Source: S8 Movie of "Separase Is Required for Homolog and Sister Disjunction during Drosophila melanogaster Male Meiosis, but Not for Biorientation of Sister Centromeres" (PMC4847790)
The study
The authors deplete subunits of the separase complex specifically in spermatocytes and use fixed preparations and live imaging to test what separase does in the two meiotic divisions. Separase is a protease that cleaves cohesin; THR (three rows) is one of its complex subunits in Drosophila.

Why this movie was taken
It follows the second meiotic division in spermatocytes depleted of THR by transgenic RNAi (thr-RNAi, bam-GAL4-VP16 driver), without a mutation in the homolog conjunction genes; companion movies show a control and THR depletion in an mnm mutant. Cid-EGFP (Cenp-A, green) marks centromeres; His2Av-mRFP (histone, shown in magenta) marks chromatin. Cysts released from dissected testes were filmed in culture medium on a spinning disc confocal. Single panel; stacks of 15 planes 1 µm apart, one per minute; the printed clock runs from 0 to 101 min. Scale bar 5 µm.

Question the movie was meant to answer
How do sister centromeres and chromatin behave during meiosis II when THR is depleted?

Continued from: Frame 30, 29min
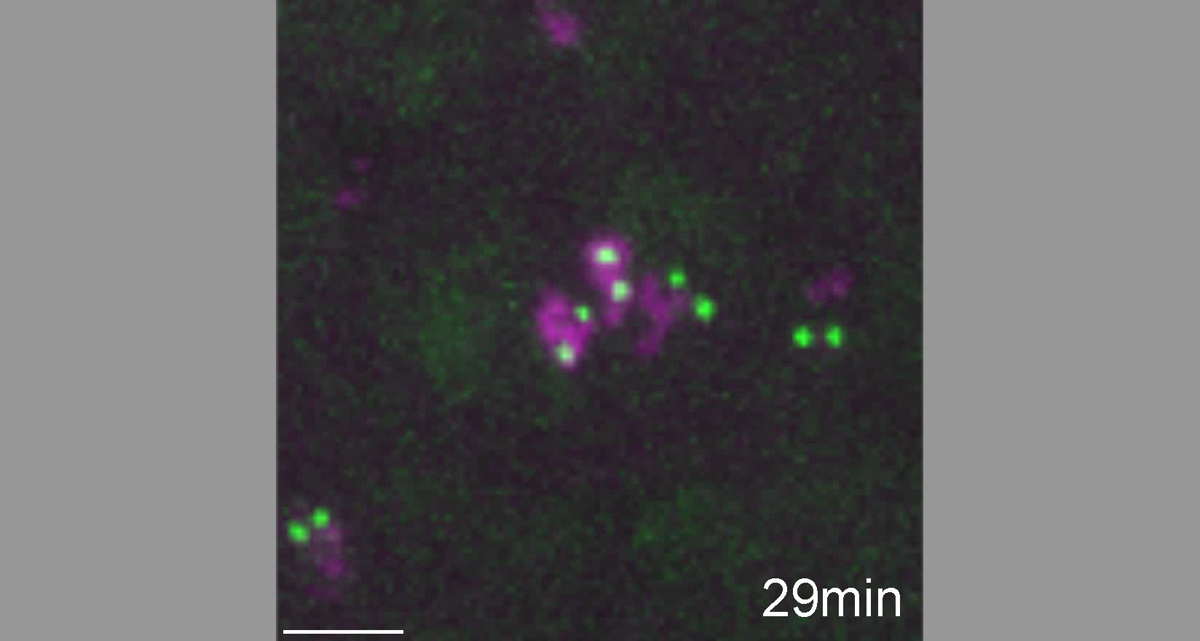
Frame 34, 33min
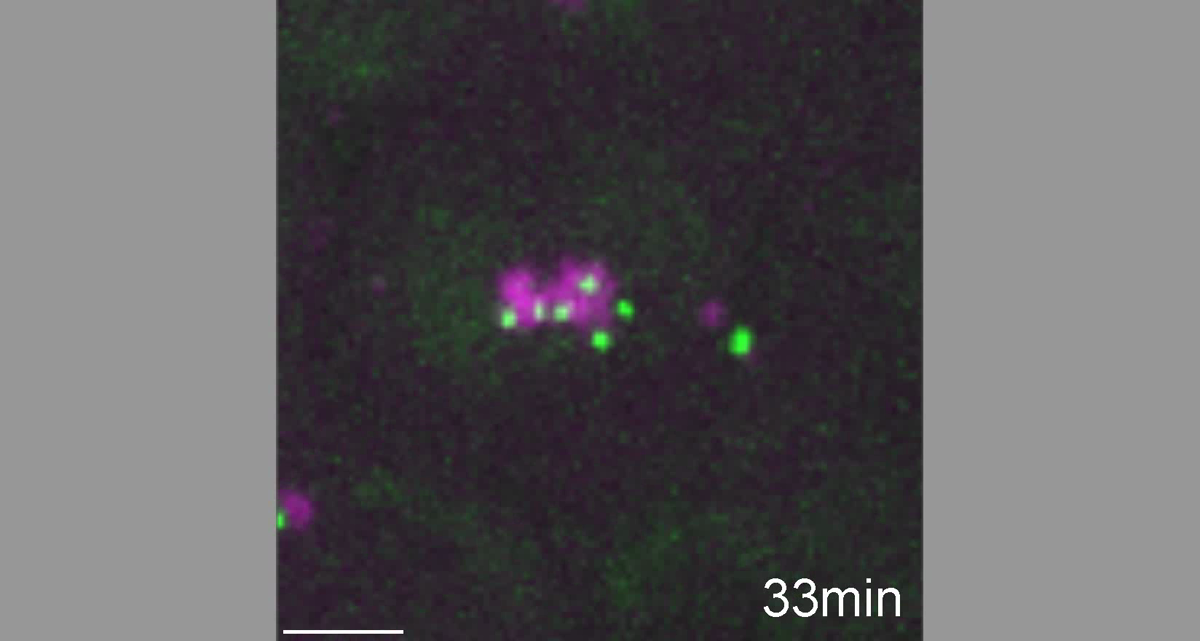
The cell continues through prometaphase II, with the spindle probably pulling the chromosomes against their remaining links. The three His2Av clumps draw together into one compact, two-lobed mass by 33 min, consistent with congression. Within the two brighter clumps, the Cid pairs stretch together, from about 1.6–1.9 to 2.6–2.9 µm at 31 min, then close to 1.2–1.6 µm. Such stretch and recoil suggests kinetochores pulled in opposite directions while still connected, though tilt in depth could contribute.

The distant pair moves out, its gap to the main mass widening from about 4 to 7 µm by 31 min, then returns to 5 µm with its spots overlapping. It may be attached to one pole and starting to congress. A compact His2Av dot nearby at 33 min fits a tiny fourth chromosome.

The count favours homologs that are still conjoined. Eight spots across the two tethered nuclei equal the sister pairs of one whole primary spermatocyte, whereas sisters of only four chromosomes would leave half the complement missing. In other work, spinning disc imaging of Cid does not resolve sisters before they bi-orient, and the conjunction protein UNO persists through interkinesis when THR is depleted (PMC7529252). The stretched pairs are therefore more likely homologs, each spot an unsplit sister pair, than sister kinetochores. No pair has parted for good.

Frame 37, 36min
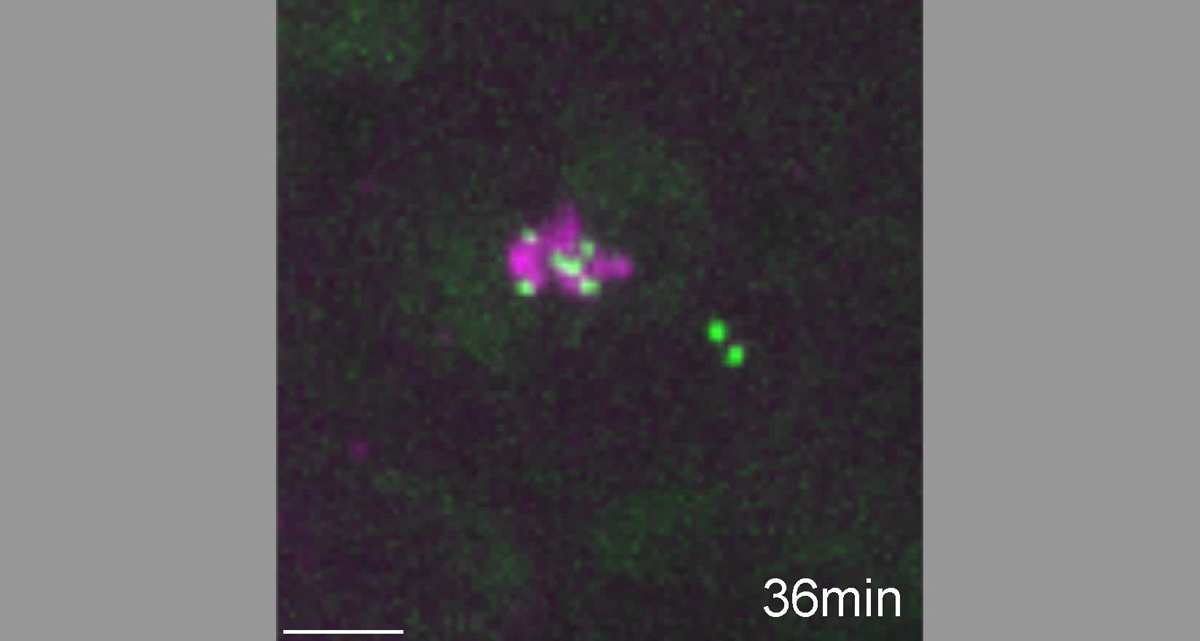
The main group of chromosomes is probably becoming bi-oriented in late prometaphase II, with sister or homolog kinetochores pulled from opposite sides but held together. In the brightest His2Av clump, Cid spots sit on opposite edges by 35 min, about 2 µm apart across the chromatin. By 36 min a second pair, about 1.6 µm apart, lies roughly parallel to it. This alignment suggests a shared spindle axis, though the spindle is unlabelled and my pairing of spots is tentative.

The two centromeres that had led beyond the fainter chromatin are drawn into the group by 36 min, and centromere-free arms now project outward. This fits congression, with kinetochores moving inward and arms trailing.

The distant pair stays 4.5–6 µm outside the group, its overlapping spots reopening to about 1.3 µm by 36 min. My suggestion that it was starting to congress is not borne out. His2Av beside it is visible at 34 min, then lost, so its chromatin remains uncertain. Eight spots persist, with no anaphase separation.

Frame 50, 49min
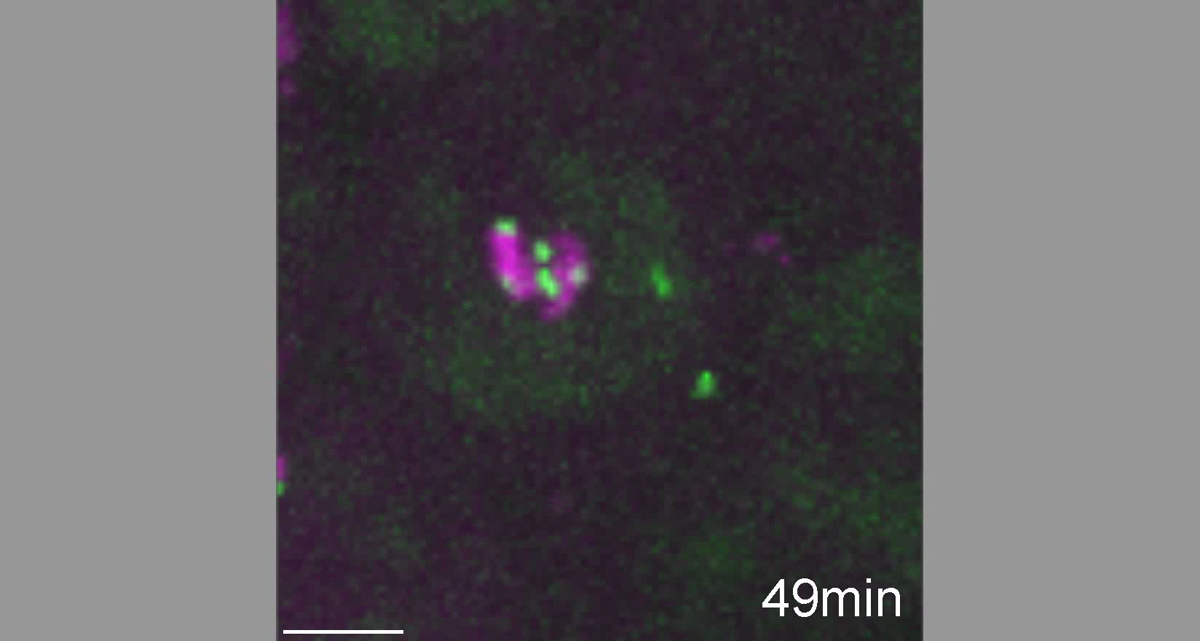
The distant centromeres are drawn far apart, probably by microtubules, while the main chromosome group stays linked. The distant Cid spots part from about 1.3 to 5.8 µm between 36 and 44 min, hold near 5.8–6 µm until 47 min, then close to about 4.2–4.6 µm by 49 min. If each is an unsplit sister pair, this is a stretched or loosened homolog pair and not sisters disjoining. With no His2Av visible between them, a tiny fourth-chromosome pair, two independent chromosomes, or centromeres on overstretched chromatin would all fit. They may be on a separate spindle belonging to the cell of the smaller nucleus, but that is a guess because microtubules are not labelled. The late closing fits recoil, though tilt could do it too. Both spots look elongated at 49 min, probably from motion or from paired centromeres.

In the main group, the outermost Cid spot leads from about 40 min and draws its clump into a rod, with a dimmer Cid spot at the opposite end about 2.5–3 µm away. This fits bi-oriented centromeres whose chromatin cannot part, as expected without separase. The remaining centromeres stay clustered, mostly between the two lobes. My statement that no pair parts now fails for the distant pair, though the group shows no anaphase.

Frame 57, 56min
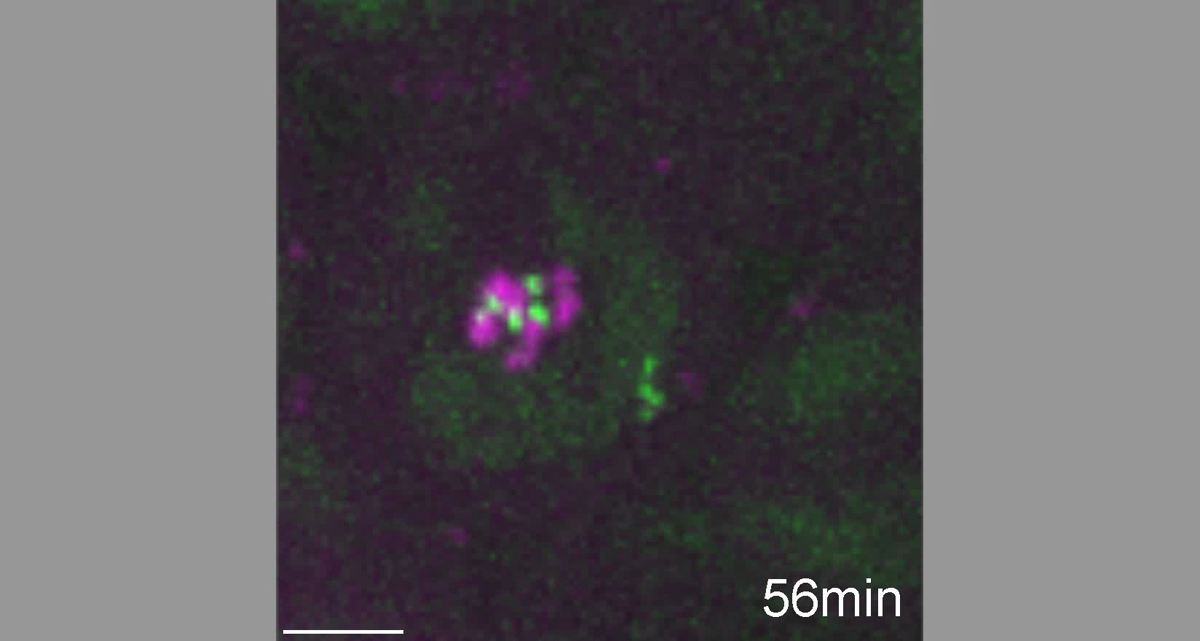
The distant centromeres are coming back together, so the parting I described was not a lasting disjunction. They close from about 4.7 to 3 µm by 54 min and form a chain roughly 2 µm long by 56 min. A hidden elastic chromatin link losing tension, or changing spindle pull, could do this, with tilt contributing.

Each distant Cid spot also begins to resolve as a doublet: the upper one is clear at 54 min, its parts about 1 µm apart, while the lower one elongates. These could be sister centromeres held loosely together, which would make each earlier spot a sister pair and favour two chromosomes, perhaps conjoined homologs. Clustered centromeres remain possible.

In the main group, the leading centromere withdraws from the rod's tip by 50 min. By 56 min about five Cid spots sit inside the chromatin, with His2Av-labelled arms radiating outward. This fits relaxed or balanced pull, or a view closer to the spindle axis. The chromatin stays together, showing no anaphase.

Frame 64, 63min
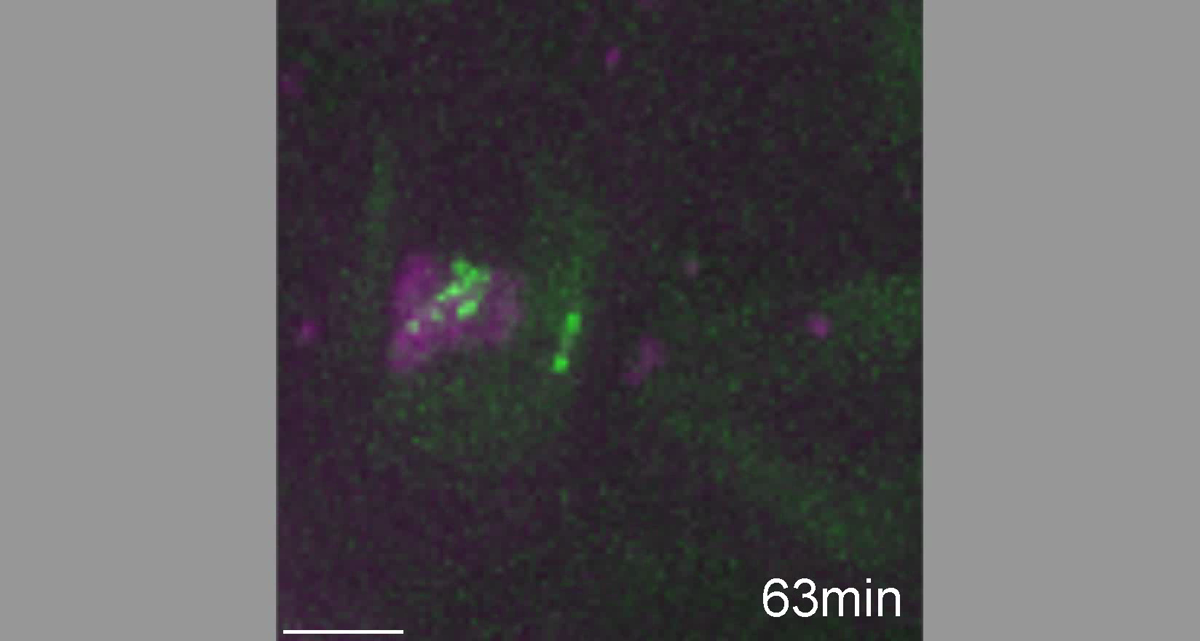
The cell appears to be leaving meiosis II without dividing its chromosomes. By 58 to 60 min the main group's four or five large Cid spots have given way to about eight smaller ones, and from 59 to 63 min its His2Av clumps and arms blur into a dimmer, smoother mass that spreads from about 5.5 to 6.5 µm long. This resembles telophase decondensation without visible anaphase, as expected if disabled separase leaves chromatin linked while the cell cycle moves on. It comes nearly 40 min after envelope breakdown; in the companion control, anaphase begins about 23 min after it, so this cell probably held its condensed state for longer.

The distant group resolves into about four spots at 57 to 58 min, strengthening the idea that each earlier spot held two sister centromeres. In the control, sister doublets are already stretched in metaphase, whereas here they become clear only near exit. Sisters can therefore probably loosen slightly despite THR depletion. By 59 to 60 min the distant group has regrouped into two compact spots, which stretch apart again from about 1.9 to 2.7 µm by 62 min, then close to 2 µm with faint Cid signal between them. Whether original sisters re-paired or exchanged partners is unclear. The main group's Cid spots also remain inside a single chromatin mass.

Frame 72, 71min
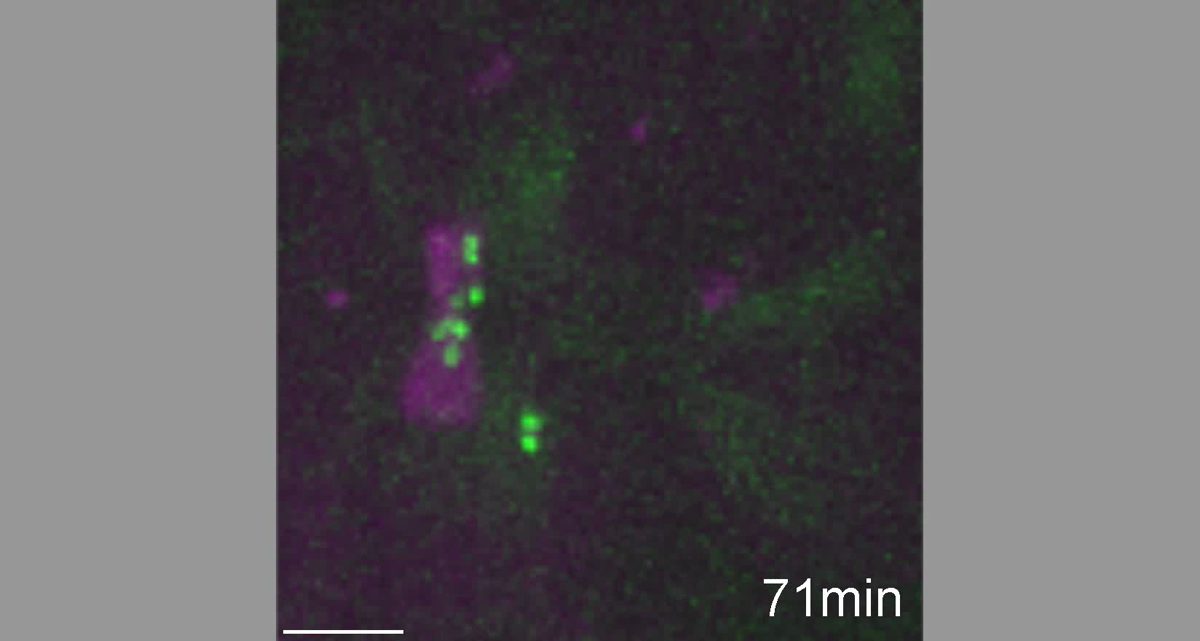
The undivided chromatin is being drawn out into two unequal lobes, but its centromeres do not lead them. His2Av stays smooth, supporting exit from meiosis II, as the mass lengthens from about 6 to 8.5 µm, mostly after 68 min. By 68 min the Cid spots lie in a band between the lobes. By 71 min most remain at the narrow waist, though a close pair has moved out along the smaller lobe. In a normal anaphase, centromeres lead toward the poles. Here, spindle elongation or cleavage may be stretching chromatin still joined at its centre, as expected without separase. Rotation could expose part of this length.

About seven to nine Cid spots now resolve in the main group, above the earlier six, consistent with limited sister splitting.

The distant centromeres collapse from about 2.2 µm apart into a compact spot by 67 min, then reopen to only 0.9 µm. This again shows reversible movement and no lasting separation.

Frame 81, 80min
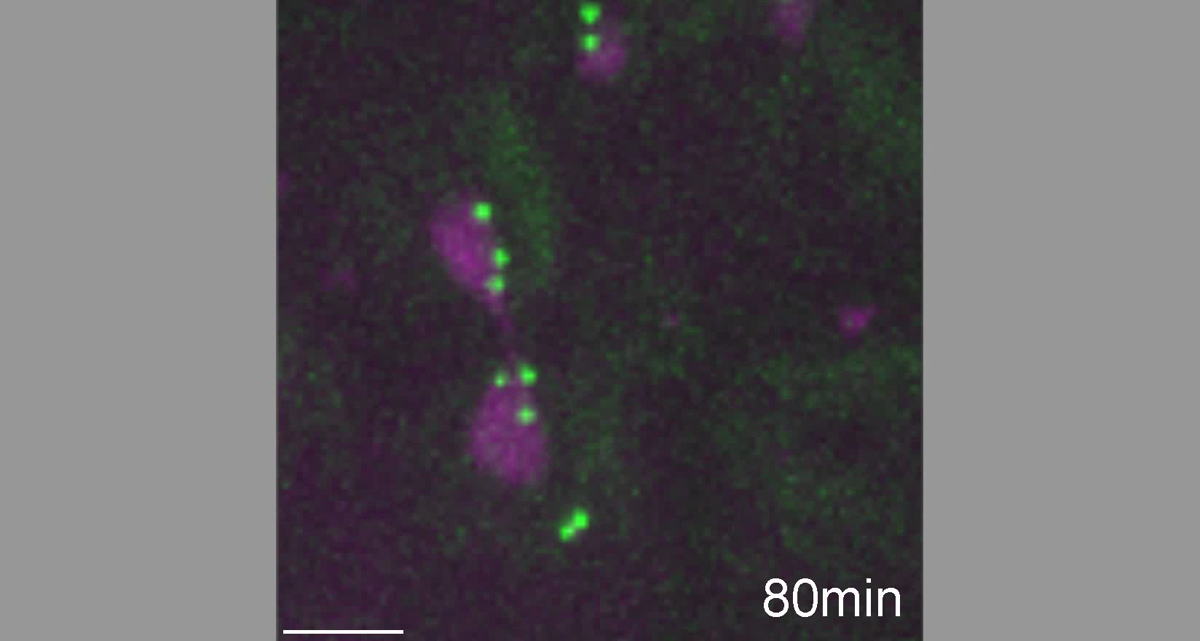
The chromatin is being pulled into two daughter masses but cannot come fully apart, which is what failure to resolve linkages without separase predicts. The two smooth His2Av lobes move steadily from about 5 to 7.6 µm apart, roughly 0.3 µm per minute, while the waist thins to a strand about 2–3 µm long that is still visible at 80 min. The cell thus recreates the tethered pair of nuclei seen at the start, supporting a similar stretched exit from meiosis I. Late spindle elongation or an ingressing cleavage furrow, both unlabelled, probably drives it.

Centromeres first line up along the waist, and two of them show how firmly they are still joined. At 73 to 74 min two small Cid spots lie about 1 µm apart along the waist; by 75 min both have come together as one spot in the upper lobe. Each carried roughly half that spot's signal, so they are probably sisters stretched by the partition and then recoiling to the same side. The close pair further out in the upper lobe also merges at 73 min. My description of exit without dividing was too strong: the mass is partitioned, three spots per lobe by 75 min, mostly near the bridge or along one edge, so they trail rather than lead. The distant pair stays about 1 µm apart. The 3:3 partition may share out homologs, but it is not seen to part these two doublets.

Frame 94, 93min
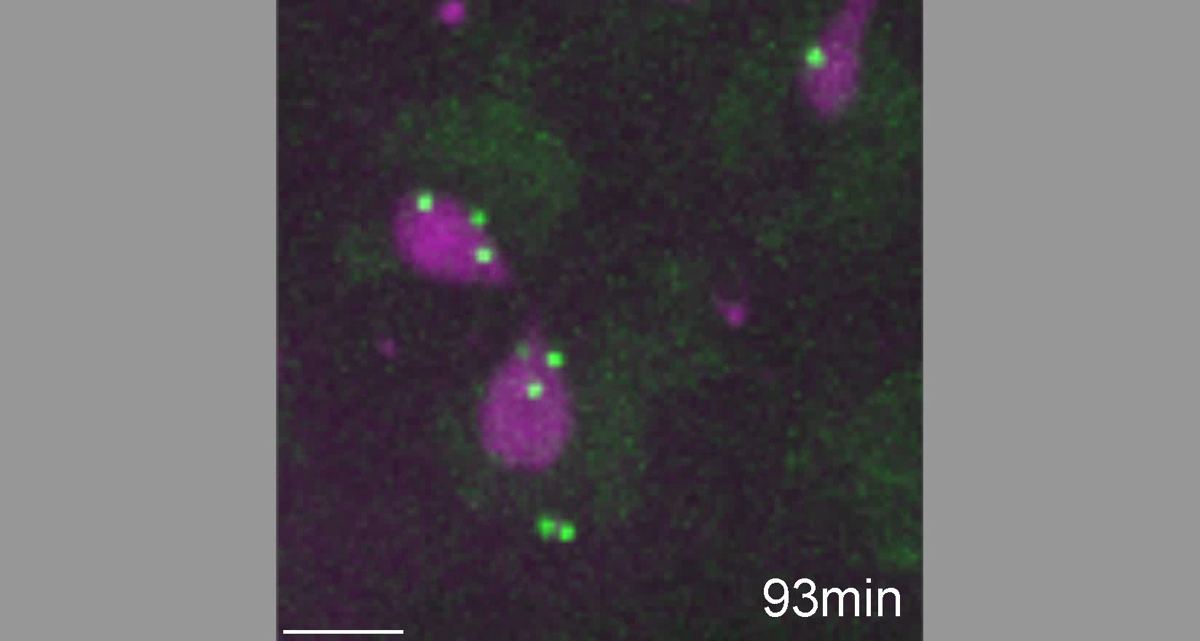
The two daughter masses are rebuilding as nuclei, while the chromatin between them fails to resolve cleanly. Their centres stay about 8 µm apart, so the pulling phase is over. Both masses grow and round out, with smooth His2Av, as expected when decondensed chromatin refills a nucleus. The bridge is continuous at 82 min, then fades in its middle, leaving a gap of about 2 µm between two points still facing each other. Faint His2Av spans that gap again at 88 to 89 min before it empties, which favours a strand near the limit of detection over a clean break at 83 min.

Each nucleus keeps three Cid spots, mostly on or near the bridge-facing side. The one nearest the bridge in the upper nucleus, the same spot formed from the doublet that had straddled the waist, resolves into two dim spots nearly 1 µm apart at 84 min, is still elongated at 86 min, then closes. This supports spots containing paired centromeres, probably sisters, loosely held but not parted. The distant pair turns and overlaps but remains within about 1 µm, outside both nuclei and without visible His2Av. Its centromeres therefore probably missed segregation altogether.

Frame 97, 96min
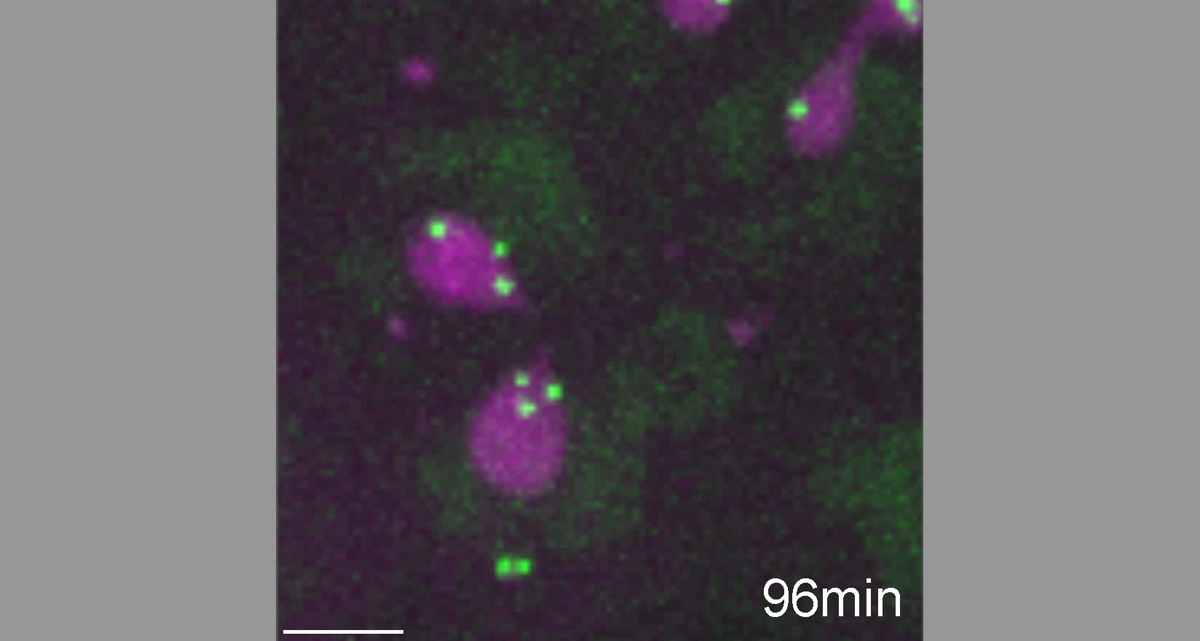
The two daughter nuclei have settled into a stable post-meiotic state, still not cleanly resolved from each other. Their centres lie about 7.5–7.8 µm apart, His2Av stays smooth, and each keeps a faint point facing its partner across a gap of roughly 2 µm. Persisting points suggest a fine strand or slow recoil, but no thread is clearly visible between them. A neighbouring cell drifting into view at 96 min has two chromatin masses joined by a continuous bridge, so incomplete chromatin separation is not peculiar to this cell.

Each nucleus still has three Cid spots. The bridge-side spot in the upper nucleus lengthens into a close doublet at 94 min, then becomes compact again, once more hinting at paired centromeres that loosen without parting. The lower nucleus's dim spot flickers but stays near half the signal of its neighbours, so it may be a chromosome with less Cid or a single centromere; the movie cannot tell.

The distant pair turns and shifts sideways but stays about 0.8 µm apart and outside both nuclei. This looks like passive drift of linked centromeres, with no sign that they will rejoin a nucleus.

